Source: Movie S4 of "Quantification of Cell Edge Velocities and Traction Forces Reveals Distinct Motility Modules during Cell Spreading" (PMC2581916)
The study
The authors place suspended immortalized mouse embryonic fibroblasts on fibronectin-coated surfaces, film them as they attach and spread, and measure how the cell edge moves and what forces the cell applies to the surface.

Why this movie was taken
It is the force-measurement part of the study. One cell, with no drug treatment mentioned, is plated in serum on an array of flexible silicone (PDMS) pillars coated with 10 µg/ml fibronectin. Single panel, bright-field, 40× air objective, focused on the pillar tips, which appear as bright spots. There is no fluorescent marker. A pillar displaced from its regular grid position is bent, and the bend reports force (13.7 nN per µm). The cell body can optically distort the images of pillars. Pillars are 2 µm wide, 6 µm tall and 3 µm apart centre to centre; no scale bar is visible in the frames supplied. Frames are 30 s apart; the printed clock runs from 0 to 54 min.

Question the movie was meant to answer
Does a spreading cell bend the pillars, and if so where, when, in which direction and by how much?

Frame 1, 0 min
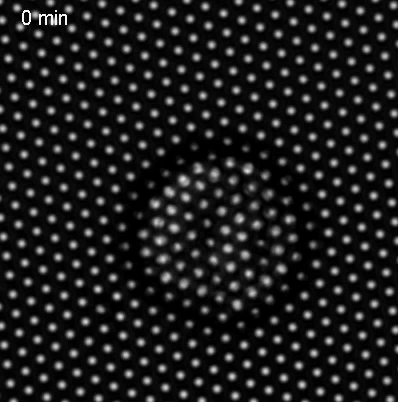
A mouse fibroblast has just settled on a bed of fibronectin-coated silicone posts and is still close to its rounded, suspended shape. It overlies a roughly circular patch about eight pillars across, around 24 µm by the 3 µm spacing, with no obvious protrusions.

In fibroblasts generally, integrins bind fibronectin and connect through adaptors such as talin to actin. Actin polymerization pushes the edge outward, while retrograde actin flow and myosin II contraction pull on the adhesions. Serum in the medium probably favours contractility through RhoA. Here each adhesion site is a flexible post, so inward traction should tilt tips toward the cell centre, with 1 µm of deflection meaning 13.7 nN. The experiment asks whether traction accompanies spreading from the first contact or develops later, and whether it concentrates at the edge.

The cell shows no convincing sign of pulling yet, although tips under its rim do appear about 0.4 µm inward, up to 0.6 µm, on every side (nominally 6–8 nN). These tips are brightened, smeared or doubled inside a dim ring, while posts just beyond keep their rows. The thick body probably acts as a lens. In other rounded fibroblasts of this study the true contact lies well inside the body outline, so this rim probably overhangs its posts. Real force there cannot be excluded, and integrin engagement cannot be seen.

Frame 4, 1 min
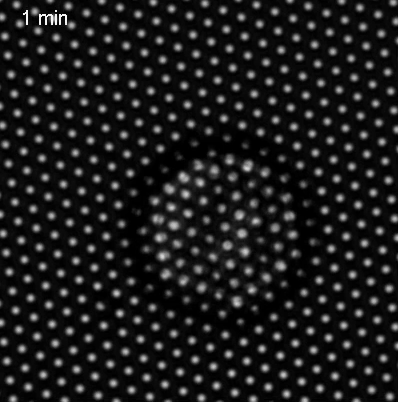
The fibroblast has not visibly spread or begun measurable pulling in this minute. Its body still covers a patch about eight pillars across, and the clear pillars around it keep their straight rows. The apparent inward offset of tips beneath the rim is unchanged at about 0.4 µm, as expected from a steady refracting body, though a steady pull there would look alike. The whole array, cell included, moves together by roughly 0.5 µm, which is stage drift and not contraction.

A few tips at the cell margin change brightness, fading on one flank and sharpening on the opposite one. The rounded body is probably shifting or changing shape slightly above its contacts, altering how it refracts light, so these changes are not evidence of force.

The cell is probably in an early phase in which integrins bind fibronectin before actin has built a broad protruding edge. Two things remain possible: a thin lamellipodium giving little bright-field contrast, and tugs of a few nanonewtons, which would move a tip only a few tenths of a micrometre, hidden beneath the distorted body.

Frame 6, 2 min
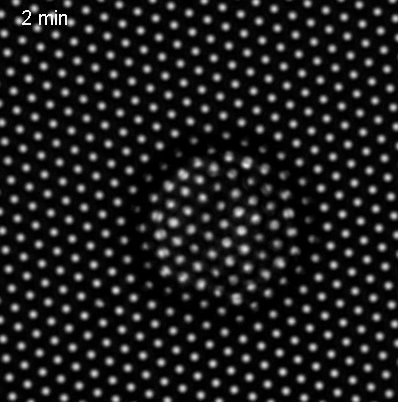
The fibroblast remains in its early contact phase, with no visible spreading or resolvable pull on the pillars. Its rounded body still covers the same patch, the dim ring around it takes in no new pillars, and the clear pillars just outside keep their straight rows. Cell and array again shift together by about 0.4 µm, so this is continued stage drift and not cell movement.

The haze between tips beneath the cell clears somewhat. The body may be settling or flattening slightly, but the background also darkens away from the cell, so a small change in focus or illumination explains it at least as well.

In other fibroblasts, spreading can begin with a lag while integrins engage fibronectin and signal to actin; this quiet period fits such a lag but does not demonstrate it. If the cell is already pulling, the forces are probably no more than a few nanonewtons per pillar, or are masked by the refracting body.

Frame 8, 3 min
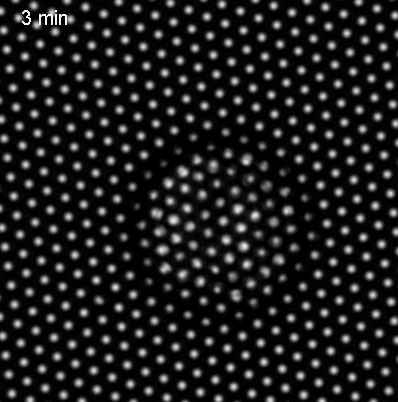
The fibroblast still shows no measurable spreading or convincing traction three minutes into the recording. Its body covers the same eight-pillar patch, and the posts outside it keep their straight rows once a shared stage drift of about 0.5 µm is set aside. Tips under the rim keep their apparent inward offset of about 0.4 µm all round, without growth, so nothing new suggests that the cell has started to pull.

The cell surface is probably not static, though. Along one flank, two neighbouring tips that had looked split become more nearly single, while a tip just inside them dims, and most of the array keeps its appearance. This local change suggests that the body is subtly reshaping or settling there, perhaps through cortical actomyosin activity or small membrane bulges. Neither can be identified without a marker. A bent post would shift as a single spot, so the splitting and merging report refraction by the cell and not force.

The quiet phase therefore continues, still consistent with early integrin engagement before broad actin-driven protrusion.

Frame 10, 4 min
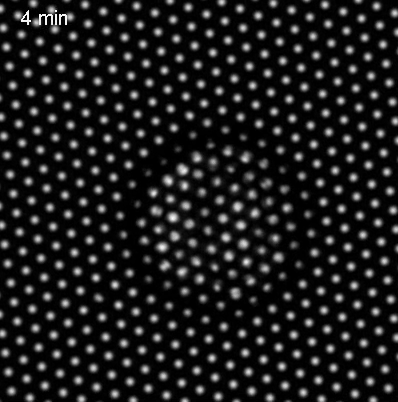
The fibroblast is still in its quiet early phase, with neither a broad protruding edge nor a convincing pull on the posts. Its body covers the same patch, and the clear posts outside keep their straight rows as cell and array drift together by about 0.4 µm. Tips beneath the rim still appear 0.4 µm or so inward on every side. That offset has barely changed since the start and ends abruptly at the rim of the body, so refraction explains it best.

The cell margin does keep changing shape. Along one stretch, a tip at the border of the body fades steadily over the minute, while two nearby tips just inside grow faint side lobes. The steady fading suggests that the cell surface above them is slowly changing thickness or curvature, perhaps through a small actin-driven bulge, a bleb or gradual settling. The changes are scattered around the cell and differ from tip to tip, so they resemble local surface remodelling more than coordinated spreading. Integrin engagement may be advancing underneath, but nothing visible here reports it.

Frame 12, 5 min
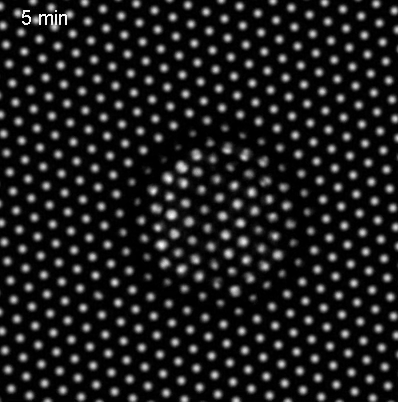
The fibroblast is still rounded and quiet at five minutes, neither spreading measurably nor clearly bending posts. Posts just outside it keep their place in the rows once a shared stage drift of about 0.4 µm is set aside. Those under its rim still appear shifted inward by about 0.4–0.5 µm all round, as before.

The persistent brightening beneath the body, the dim ring around it and this inward shift suggest that the cell remains thick and curved: it probably acts as a weak lens, gathering light inward at the ring's expense. Flattening should weaken this pattern, yet its extent and contrast have hardly changed. A very thin lamellipodium could still escape detection.

Small surface changes continue. A clearly doubled tip at one margin becomes more nearly single, while a partly split neighbour stays uneven. This fits slight local reshaping of the cell surface, perhaps by the actin cortex, without coordinated outward growth. The lag therefore continues, though integrin engagement remains unseen.

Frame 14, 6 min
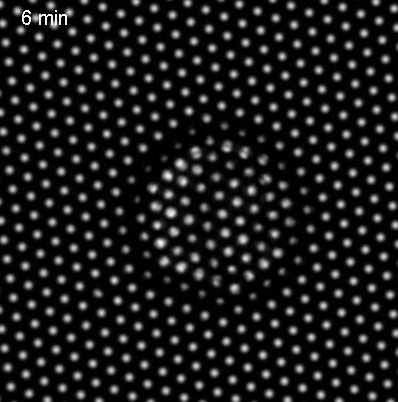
The fibroblast is still rounded and not measurably pulling, but its margin is reshaping along one flank. There, three or four tips in the dim ring fade progressively over the minute, while two tips just inside become more mottled or split. Because neighbouring tips change together, the cell surface above them is probably steepening or edging outward by less than one pillar spacing. A small actin-driven bulge, a bleb or slight rocking of the body could each do this. A tip at the opposite margin also splits more clearly, so the change is not confined to one side, and the ring takes in no new pillars.

Posts around the cell keep their rows after a shared drift of about 0.3 µm, with no inward lean from any side. Cortical reshaping is therefore visible before any resolvable traction, although weak pulls beneath the refracting body remain hidden. Broad, coordinated spreading has not begun.

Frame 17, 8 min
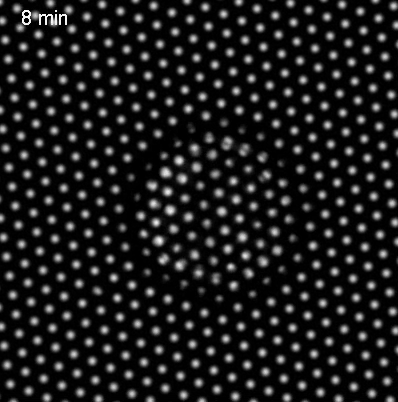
The fibroblast is still rounded, with no resolvable pull on the posts, but its surface keeps reshaping, most clearly along one stretch of margin. There, over the two minutes, a doubled tip becomes more nearly single while a neighbour just outside it brightens and begins to split. Two faint tips in the dim ring beside them also recover some brightness. The light-gathering part of the body has therefore probably edged outward locally by less than one pillar spacing, through slight flattening, a small actin-driven bulge or a tilt of the whole cell.

Across the cell from there, two or three margin tips become split or mottled, so the remodelling is neither uniform nor confined to one side, and the outline has not grown overall. Posts outside the body keep their rows after about 0.4 µm of shared drift. The surface is thus changing shape without detectable traction at the edge, though tugs of a few nanonewtons beneath the body could still be hidden. Broad, coordinated spreading has yet to begin.

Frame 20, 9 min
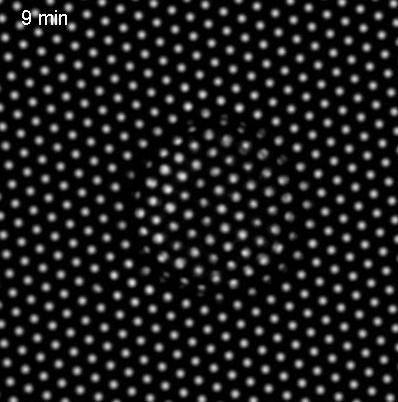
The fibroblast now appears to be reshaping its margin in a more coordinated way, possibly the first flattening or outward spread of the body. Over the minute, several faint tips in the dim ring progressively split into pairs along one long arc of the margin, and others do so on the opposite side. Just inside both arcs, several previously split or mottled tips become more nearly single, and one faint tip brightens. This band of strong refraction has therefore probably moved outward by less than one pillar spacing.

Actin-driven protrusion, relaxation of the rounded cortex or passive settling could each do this. A focus change alone is less likely, because the clear posts keep their appearance.

Posts outside the body keep their rows after about 0.4 µm of shared drift, so no resolvable traction accompanies the change. The split tips are optical and cannot be read as bending; weak pulls at the margin could be hidden among them.

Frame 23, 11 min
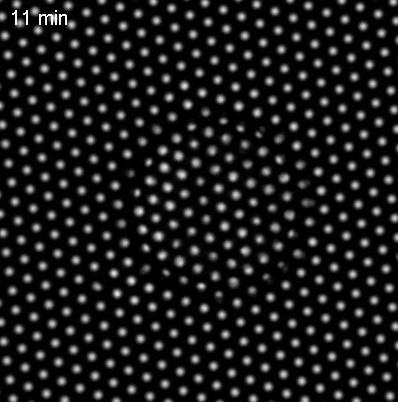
The fibroblast has begun to spread or flatten outward around most of its perimeter, which strengthens the earlier suspicion of coordinated reshaping. Tips that were split or faint along the upper arc and on the opposite side progressively become brighter single spots. Several posts farther out, mainly along one flank, dim and smear as the refracting zone reaches them. The zone in which tips are visibly displaced widens from about 29 to 32 µm across, unevenly around the cell. The clear posts stay sharp, so a focus change is unlikely.

Actin-driven protrusion from newly engaged integrin contacts probably contributes, but passive flattening of a relaxing cortex would look similar.

The inward offset of margin tips, present since the start, moves outward with this zone: new tips acquire up to about 0.6 µm (nominally 8 nN), while fewer tips farther in are strongly shifted. An offset that travels with the steep rim of the body is best explained by refraction, helped by the inner lobe of a split tip outlasting the outer one. Posts just outside keep their rows after about 0.3 µm of shared drift, so outward reshaping is visible before any convincing traction.

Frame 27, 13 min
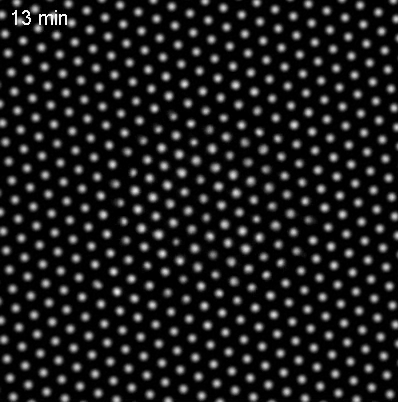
The fibroblast is flattening quickly, the clearest shape change so far. Over two minutes most split or smeared tips around its margin become single, beginning along the upper and far flanks and then the lower edge. The zone of displaced tips widens from about 32 to 37 µm across, advancing most, by about one pillar, on the flank where new tips dim. The steep rim of the rounded body is therefore probably thinning into a shallower slope, as actin-driven spreading and cortical relaxation would produce.

The inward offsets beneath the cell shrink as this happens. Fewer tips lie more than 0.3 µm inward, the largest offset falls from about 0.6 to 0.5 µm, and tips well inside keep only 0.1–0.2 µm. Because the offset weakens as the body thins and travels with its rim, refraction explains most of it, though brief or weak tugs remain possible. Posts farther out hold their rows after about 0.3 µm of shared drift, so spreading is still proceeding without clear sustained traction.

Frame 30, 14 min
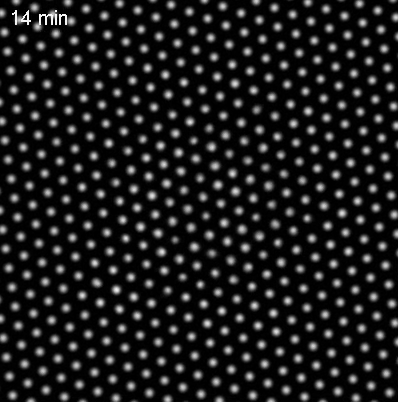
The fibroblast is still flattening and widening, with local unevenness. On both flanks, the last smeared or double-lobed rim tips resolve into single spots, so the cell surface above them has probably thinned into a gentler slope. The zone of displaced tips grows from about 37 to 40 µm across, close to the pace of the previous two minutes. One tip at the lower edge dims and trails a faint lobe outward, and another beyond the upper flank becomes mottled, suggesting that thicker cytoplasm or a local protrusion has just reached them. Actin polymerization could drive this advance, though continued cortical settling would look similar.

Tips now lie about 0.15–0.3 µm inward in a broad ring all round the cell, nominally 2–4 nN each, and these spots are clean. Inward pulling from every side is what actomyosin traction on integrin contacts should produce. Yet the offsets inside this ring are shrinking as the body thins, while weaker ones appear farther out, which fits refraction by a spreading slope. Growth of the offset in a thin region would favour real traction. Posts farther out stay in their rows after a shared drift of about 0.3 µm.

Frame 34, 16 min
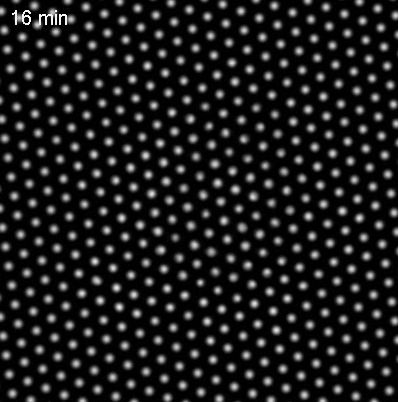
The fibroblast is still thinning and spreading, now slowly. At its lower edge two neighbouring tips brighten steadily, and the one that was dim with an outward lobe becomes a clean single spot. The steep part of the cell surface has probably moved past them or flattened above them. The mottled tip beyond the upper flank also becomes rounder. The zone of displaced tips widens a little more, from about 40 to 42 µm across, by actin-driven protrusion or cortical settling. Under the body, one tip broadens and dims and another smears on one side, so the thicker cytoplasm is still reshaping.

The small inward offsets seen at 14 min ease beneath the body, from nearly 0.2 to about 0.13 µm on average, after about 0.3 µm of shared drift. Newly reached posts farther out gain only about 0.1 µm, nominally 1–2 nN. This pattern still favours a thin refracting slope over traction, although weak pulls by the advancing edge would look the same. Spreading still runs ahead of any convincing sustained force, and posts beyond this zone keep their rows.

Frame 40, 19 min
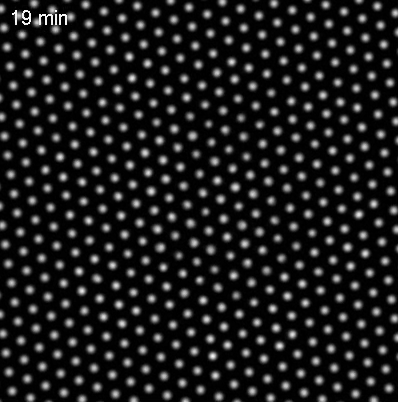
The fibroblast has begun to pull weakly at its edge while it is still spreading. Around the perimeter, some 20–25 µm from the centre, about twenty posts now lean more than 0.2 µm inward and eight lean 0.3–0.4 µm (4–5 nN), after a shared drift of about 0.4 µm. None of these outer posts exceeded 0.2 µm at 16 min. A lowermost edge post is among the earliest, bending steadily from about 17 min to some 0.35 µm as a clean single spot. Others follow on the upper, left and right flanks. The offsets grow outside the thick body, where refraction should be weakest, so they probably report actomyosin traction on the newest integrin contacts.

The zone of displaced tips widens from about 42 to 45 µm, so the thin sheet is still advancing, more slowly than before. Under and around the body, two tips that were bright at 16 min dim progressively, a few near the upper margin fade, and a broad mottled tip becomes cleaner. Cytoplasm is probably flowing outward as the centre flattens. Tips beneath the body stay within about 0.1 µm of their rows on average, so pulling begins at the periphery.

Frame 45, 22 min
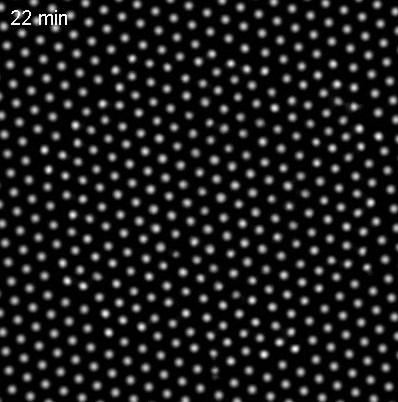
The fibroblast now pulls strongly around its whole perimeter. Most edge posts pass half of their final bend between about 20.5 and 21.5 min, on every flank, after a slow start, and they stay bent to 22 min. More than sixty tips now lie about 0.4–0.8 µm inward after a shared drift of about 0.2 µm, nominally 5–11 nN each and some 500 nN in all. They are mostly clean, single spots moving inward from opposite sides, which neither drift nor refraction explains well.

Most of the pull falls in a peripheral band one to three posts deep and about 51 µm across, while posts under the centre keep within about 0.1 µm of their rows. The cell must therefore have spread widely as a thin, low-contrast sheet. Just behind the edge, about a dozen posts lean outward by 0.15–0.4 µm, opposite to their neighbours, which suggests that some contractile spans link edge contacts to contacts only a few micrometres inside; refraction could add to the smaller shifts.

Strong force thus appears after substantial spreading. Myosin II probably engages integrin-linked actin around the edge almost together; myosin and adhesions are unlabelled. A few edge tips grow faint side lobes, possibly from ruffling membrane.

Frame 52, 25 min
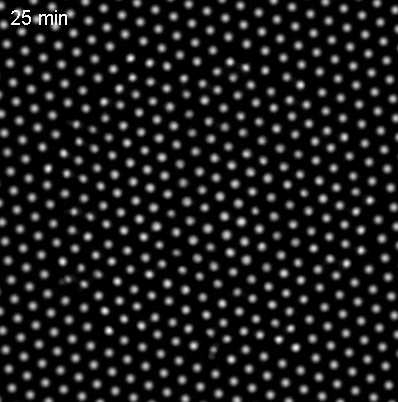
The fibroblast first pulls harder and then loses grip at parts of its edge. Summed pull on the strongly bent posts rises from about 500 nN at 22 min to a peak near 600 nN around 24 min, then begins to fall. On the upper-right flank, about ten outer posts spring back by about 0.4–0.9 µm, after about 0.2 µm of shared drift. They return to their rows mostly between 24 and 25.5 min, which means roughly 5–12 nN per post is lost. Outermost posts also recoil at the lower edge, one of them slightly earlier, and on the top and upper-left flanks, so the releases are patchy and not synchronous.

Several posts just inside these sites lean further inward by about 0.3–0.45 µm, or 4–6 nN, and some that had leaned outward swing inward. The pull has therefore shifted inward instead of simply relaxing. Actomyosin tension probably exceeded what the outermost integrin contacts could hold, so the thin edge retracted and neighbouring contacts took more load. Locally reduced contraction cannot explain those added pulls by itself. Other edge posts remain bent, and central posts largely hold position, so force stays peripheral.

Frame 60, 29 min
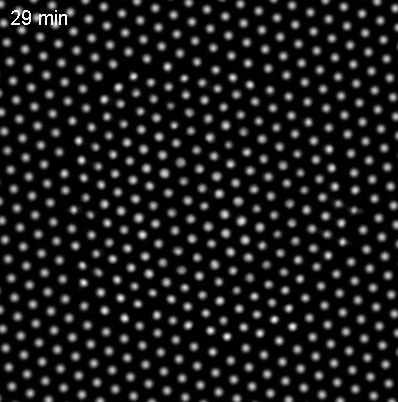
The fibroblast keeps contracting while its grip fails around most of the perimeter, so the pulling zone shrinks from about 49 to 44 µm across. What began as scattered releases has become an inward shift of the whole ring. Outer posts return to their rows by roughly 0.4–0.9 µm, losing about 5–12 nN each: most upper-left posts let go by about 27 min, several on the right flank follow one after another from about 26 to 29 min, and lower posts slip at various times through the interval. Neighbouring contacts therefore fail individually.

On the right flank, posts just inside the failures lean another 0.3–0.5 µm inward (4–7 nN) after nearly 0.3 µm of shared drift, and some there now sit 0.85–0.95 µm inward; the strongest lower-edge post is at about 0.7 µm. Load is again passing to the next contacts, as expected if actomyosin still pulls while outer integrin links detach one by one; neither is labelled. A tip on the right flank gains a faint outward lobe, perhaps from trailing membrane or ruffling. Central posts still show little pull.

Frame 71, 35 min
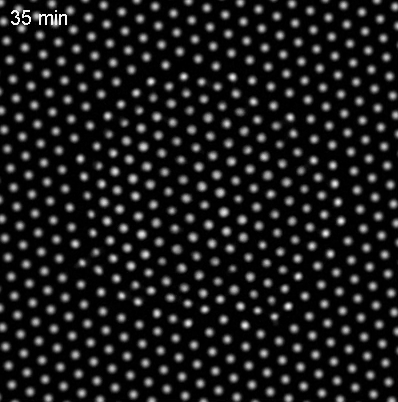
The fibroblast is still contracting, and its edge keeps slipping, so the pulling ring shrinks from about 44 to 40 µm across. After about 0.2 µm of shared drift, outer posts on nearly every flank recoil by 0.4–0.9 µm, losing about 5–13 nN each. Some drop quickly: a right-flank post loses most of its bend between 32 and 33.5 min, and a lower-edge post does so near 33 min. Others ease back over two minutes or more, including another right-flank post and several upper-left ones between about 30.5 and 33 min, and one left-flank post over about four minutes. A freed elastic post should recoil almost at once, so these contacts probably bear a gradually falling load as they slip or disassemble.

Two upper-right posts inside the failed edge lean about 0.4–0.5 µm further inward (6 nN), and a few on other flanks gain about 0.3 µm, showing continued transfer of load. Fewer posts gain load than lose it, and summed pull on strongly bent posts falls from about 500 to 460 nN. Faint outward lobes on a left-flank and a lower-edge tip may mark trailing membrane or ruffles. Central posts remain nearly unbent, so actomyosin pull still reaches the substrate mainly at the periphery.

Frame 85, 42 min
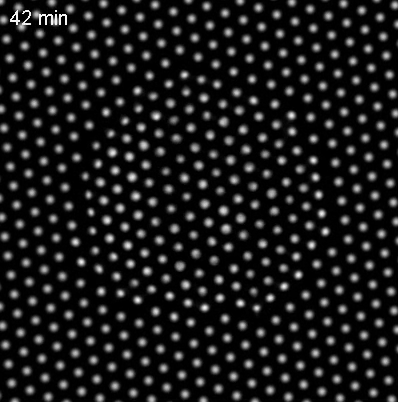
The fibroblast is still contracting as its edge slips inward, and the pulling ring shrinks from about 40 to 38 µm across. After about 0.2 µm of shared drift, four neighbouring right-flank posts recoil by about 0.4–0.65 µm, losing 6–9 nN each, mostly between 35 and 37 min. The three just inside lean 0.35–0.45 µm further inward, gaining 5–6 nN, but they load slowly, mainly from about 37 to 40 min, and then hold to 42 min. Release therefore comes first and reloading follows over several minutes.

Upper, upper-left and lower-right posts also return by 0.5–0.75 µm, the upper ones over several minutes. The newly loaded right-flank posts now sit 0.75–0.8 µm inward, or 10–11 nN, close to what earlier edge posts carried. Actomyosin probably reloads each new outermost row of integrin contacts to a similar level. Summed pull on strongly bent posts falls only slightly, to about 430 nN, which may reflect fewer edge posts more than weaker pulling on each.

Central tips vary in brightness but largely keep their rows, which suggests shifting cytoplasm above them and not new force.

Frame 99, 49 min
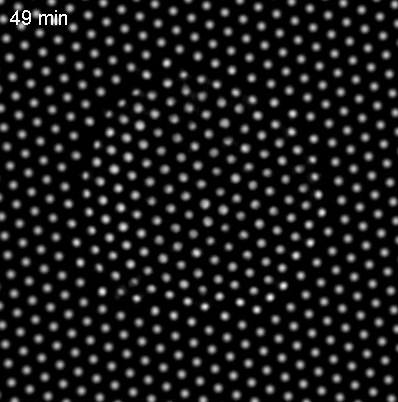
The fibroblast still pulls with its periphery, but it has largely stopped losing ground, and one flank is regripping farther out. The ring stays about 38–39 µm across after roughly 0.1 µm of shared drift. Along the upper-left margin, an outer post that had eased to about 0.3 µm now leans about 0.9 µm inward, gaining some 8 nN, mostly between 43 and 45 min, and its two neighbours gain about 0.25 and 0.45 µm (3–6 nN). Posts just inside ease by about 0.1–0.3 µm, reversing the earlier inward transfer of load. Two bordering posts lean mostly along the edge toward this region, perhaps under tension running along the rim.

The lamella has probably re-extended there, formed new integrin contacts and loaded them through actomyosin. Faint lobes and dimmed tips suggest thin, moving membrane, though refraction may exaggerate some offsets.

Slip has not ended: two posts on the right and lower-right edge recoil by about 0.45 µm, losing 6 nN each, one near 43 min and the other near 46 min. Most other edge posts hold their bend, and central posts remain nearly upright. The steady shrinkage noted earlier is therefore giving way to local turnover of grip.

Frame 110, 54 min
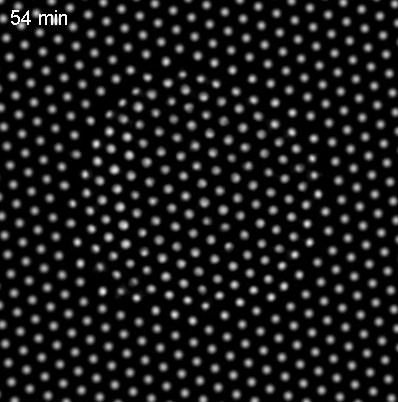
The fibroblast ends the movie with its edge turning over: it grips new posts on some flanks while losing one elsewhere. An outer left-flank post that stood nearly upright now leans about 0.7 µm inward, gaining 9 nN, mostly between 51.5 and 53 min. Two upper-left posts lean a further 0.4–0.5 µm (6–7 nN), partly along the rim. The thin edge has probably re-extended onto these posts and loaded fresh integrin contacts through actomyosin, supporting the regripping proposed at 49 min.

On the right flank, one outer post recoils about 0.5 µm, losing some 7 nN, while a few posts inside the edge of that flank gain only 0.2–0.3 µm (3–4 nN). This again looks like failure of an outer contact with load passing inward. Shared drift is below 0.1 µm, and most other edge posts hold their bend, so the ring is nearly stable at about 39 µm across. Summed pull on strongly bent posts rises again, from about 440 to 500 nN.

Central tips vary in brightness but shift little, consistent with moving cytoplasm. Strong traction thus developed after substantial spreading, pointed inward and remained peripheral, even as individual contacts slipped and were replaced.

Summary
A spreading fibroblast grips fibronectin through integrins, extends its edge by actin polymerization and pulls inward with actomyosin, according to work on other fibroblasts; none of these molecules is labelled here. For about 8 min this cell stayed rounded, about 24 µm across, with only small surface changes; tips under its rim looked shifted inward by about 0.4 µm on every side, most likely by refraction. From 9 min the body flattened, and the zone of displaced tips widened from about 29 to 40 µm by 14 min and 45 µm by 19 min, while the optical offsets faded. Outer posts began to bend weakly from about 17 min. Pull then rose steeply around most of the perimeter between about 20 and 22 min, in a ring about 51 µm across, and peaked near 24 min. From then outer contacts failed individually and posts just inside took up load, so the ring shrank to about 44 µm at 29 min and 38 µm by 42 min. From 42 to 54 min the size held nearly steady as some flanks regripped posts farther out and others slipped. Contraction probably first outpaced edge adhesion, then came closer to balance with renewed protrusion.

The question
Yes, the spreading cell bends pillars. Weak bending appears at the edge from about 17–19 min, strong bending from 20 to 22 min, after most of the spreading, and it lasts to 54 min. It lies in a peripheral band one to three posts deep and points mainly toward the cell centre, while central posts stay within about 0.1 µm of their rows. At 22–24 min about a dozen posts just behind the edge lean outward instead. Edge tips typically move 0.4–0.8 µm, about 5–11 nN each; strongly bent posts sum to about 600 nN at the peak and 430–500 nN later. The movie answers clearly for place and direction: compare the outer posts at 16 min with inward-leaning edge posts at 25 and 54 min. It answers only partly for onset and small forces, because refraction by the rounded body mimics inward bending of up to 8 nN in the first minutes and could hide real pulls, and only one cell was filmed.

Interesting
1. *Traction rises almost together around the cell.* Half of the edge posts pass half of their final bend within about half a minute, on every flank, after weak leans over the preceding minutes. A cell-wide trigger, such as RhoA activation or membrane tension rising as spreading slows, could recruit myosin II. I am confident of the timing and unsure of the cause. Image a RhoA sensor and myosin on pillars, and add blebbistatin or a ROCK inhibitor.

2. *Outer contacts fail and load passes inward.* Newly loaded posts reach similar forces (about 10–11 nN), sometimes only minutes after the outer release, suggesting a limit set by adhesion strength or by contraction. I am confident of the transfer, less so of a limit. Track talin or paxillin during each release while varying fibronectin density and pillar stiffness.

3. *Shrinkage gives way to regripping, with some posts leaning along the rim.* Renewed protrusion could be offsetting slip, and a peripheral actin cable could pull sideways. I am fairly confident of regripping; the cable is a guess. Image actin and membrane, inhibit Arp2/3, and cut the rim with a laser to see whether those posts recoil.

